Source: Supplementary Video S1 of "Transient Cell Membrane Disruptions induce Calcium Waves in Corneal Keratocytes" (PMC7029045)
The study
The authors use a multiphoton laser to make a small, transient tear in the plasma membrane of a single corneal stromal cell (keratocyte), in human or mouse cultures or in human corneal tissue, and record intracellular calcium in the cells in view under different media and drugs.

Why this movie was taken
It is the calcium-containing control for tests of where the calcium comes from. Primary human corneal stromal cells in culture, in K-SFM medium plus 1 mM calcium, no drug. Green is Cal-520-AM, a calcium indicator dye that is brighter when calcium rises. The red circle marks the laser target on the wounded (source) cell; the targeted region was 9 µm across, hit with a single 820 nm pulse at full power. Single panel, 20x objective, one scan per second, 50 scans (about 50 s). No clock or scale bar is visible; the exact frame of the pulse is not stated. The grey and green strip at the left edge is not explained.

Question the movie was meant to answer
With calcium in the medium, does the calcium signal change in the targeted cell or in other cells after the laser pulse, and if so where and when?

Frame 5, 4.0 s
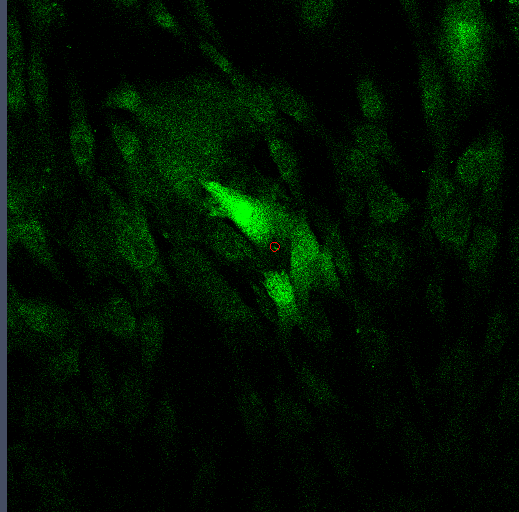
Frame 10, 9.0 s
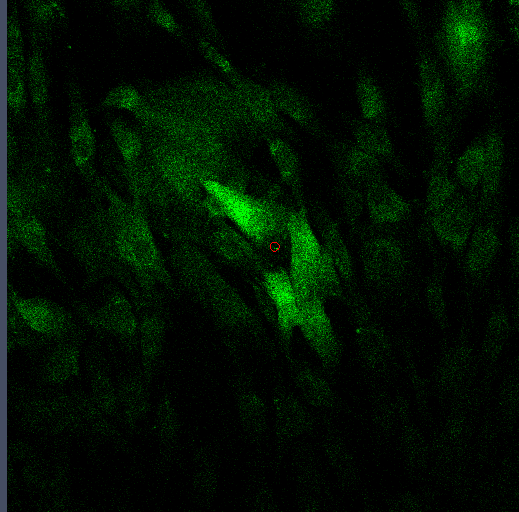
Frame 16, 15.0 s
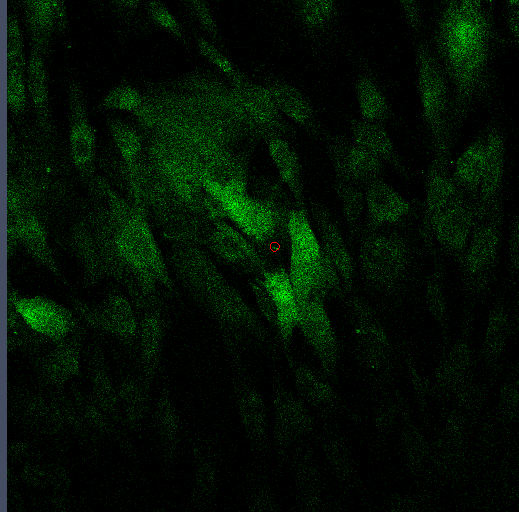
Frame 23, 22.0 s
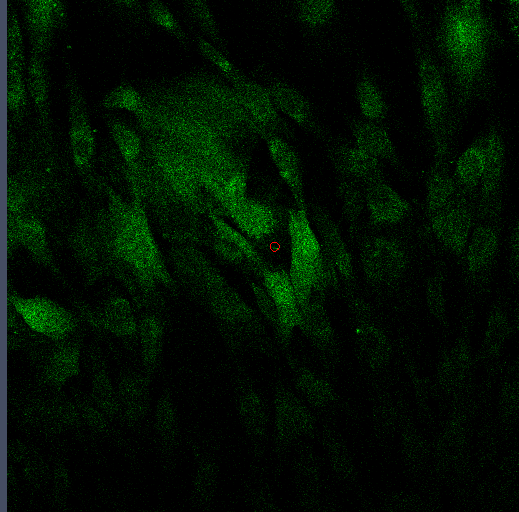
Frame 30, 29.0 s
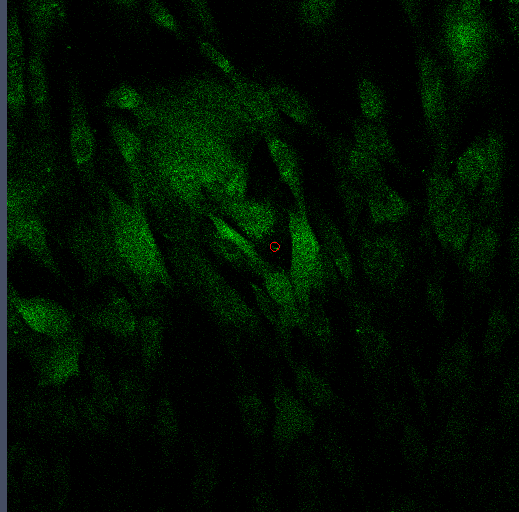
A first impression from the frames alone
Late responses seem to run back toward the wound, as if from a second centre. Seen: the lower-left cell, over 200 µm from the target if the circle is to scale, rises from about 7 s and peaks near 16 s. The field-edge cell peaks at about 18-20 s, the tapering cell nearer the wound at 24-26 s, and the spindle beside the source speeds up from 22-24 s. Peak order on this side is roughly far to near, the reverse of a wave leaving the wound. Inference: a secondary site could release ATP, a wave could enter from outside the field, or each cell could have its own sensitivity. The cell touching the first lower-left responder peaks last, near 29 s, so the inward order is not perfect.

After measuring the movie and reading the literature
Distant cells peak early; second centre not shown
After one corneal cell is wounded, two far cells on the left reach their calcium peak before a cell nearer the wound, but the cells around the supposed second centre are late or silent, so differing delays from cell to cell explain it more simply than a wave running back.

The pattern the first reader described is there. After the pulse, between frames 1 and 2, lower-left cell A peaks at 16-17 s, the top-left edge cell at 19-20 s and the tapering cell, nearer the wound, at 25 s; the spindle beside the source is still rising at the end. Among the five named cells, the farther cell peaks first in 7 of 9 pairs; over the whole field in 21 of 50.

The test the reader asked for was onset, and it does not clear the idea away. At 10% of the rise, far-first falls to 12 of 50 pairs over the field but remains 5 of 9 on the left, four of those five involving the late spindle. The taper seems to start before A, but much of its early ramp is glow shared with the large flat cell; after subtraction it starts at 7 to 11 s, level with or after A. So I do not claim that left-side arrival runs outward.

What argues against a second centre is its surroundings. B, touching A, peaks last of the four left transients; a neighbour 70 px away is silent, the left-edge cell hardly changes, and yet the top-left cell 296 px away follows A within 3 s. The top-left cell also lights first on its wound-facing side. A itself leans the other way, but its interval includes zero. No single origin, the wound included, fits these ten cells well.

Leapfrogging also happens elsewhere. In calcium-free S2 a cell 73 px out peaks at 16 s while the cell between it and the source waits until 29 s. S15 has two such pairs, picked by hand; S18 is mostly outward; S3 and S20 have no far responders to score.

The simplest account is that each cell has its own delay and rise time. Urothelial cells given uniform ATP show the same classes, including slow risers and silent cells. This is inference: neither the carrier nor the sensitivity was tested in this field, and with one pre-wound frame a spontaneous transient cannot be excluded.

The paper shows staggered neighbours in Fig. 1b and one still of this movie in Fig. 2a, and remarks on responders without obvious connection, but does not analyse order against distance. What remains is a small addition: in these cells, peak time should not be read as direction of travel. Repeated wounds in one field would decide it: delays fixed per cell mean sensitivity; delays locked to A mean relay.

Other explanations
1. Secondary release from A (about 8%). For: A leads the other far transients; far-first order among the five cells persists at 10% (5 of 9). Against: B, touching A, peaks last of the four left transients; a neighbour 70 px from A never responds; the left-edge cell, 97 px away, changes by under 4 levels after frame 2, while the top-left cell 296 px away follows by 3 s. Correlation with distance from A is -0.17 (half-rise) and -0.19 (10%).
2. Wave entering from beyond the left edge (about 7%). For: A's inner gradient leans this way, not significantly. Against: the left-edge cell barely changes and the top-left cell lights first on its wound-facing side.
3. Spontaneous firing of one or more of these cells (about 15%). One pre-wound frame only, so it is untested here. No responder beyond 150 px in S2, S3 or S20, but those are other media and drugs.
4. Artefact. Noise and drift rejected for the transients. Spill-over is real for the taper's early ramp: its 1-6 s slope falls from 0.64±0.08 to 0.15-0.28 per s after subtraction.
5. Chance arrangement. A freely fitted origin is no better than shuffled times (r=0.30, p=0.78; r=0.43, p=0.54), and the wound itself fits poorly too (r=0.22 and 0.35). With ten cells the test is weak for every origin.

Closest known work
Nearest: PMC4387530 (opened, passages). Human urothelial cells given uniform ATP fall into immediate, delayed, slowly rising, slow-rise-then-peak and silent classes. Same: delay and shape differ between like cells. Left as new: only that, in wounded corneal stromal cells, such differences can make a few far cells peak before nearer ones.
PMC7029045 (source, opened): same cells, staggered responders, no order analysis.
PMC5640625 (opened, passages): astrocytes; far responses transient and carried by diffusing ATP, argued not regenerative.
PMC4686426 (opened, passages): MCF-10A; calcium response to equal ATP doses highly variable between cells.
PMC6205812 (opened, passages): one osteoblast poked, neighbours give delayed P2-dependent responses.
PMC2857883 (opened, passages): STC1 promotes ATP release from bystander cells, so secondary release exists elsewhere; the wave there travels outward from a scrape.

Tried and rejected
The claim that left-side onsets run outward (taper before A): withdrawn after spill-over subtraction. Onset against distance from the wound: Spearman 0.50, p=0.12 for 11 regions; 0.89 without the spindle, a post-hoc omission; left five alone -0.10. Free-origin fit: no better than chance, low power. Automatic segmentation: rho 0.87 in S1, but it splits the large flat cell, counts the frame-2 step and misses the spindle; in S15 many of 23 objects are fragments and rho is 0.02. Inner gradients of the spindle and bottom cell: too noisy.

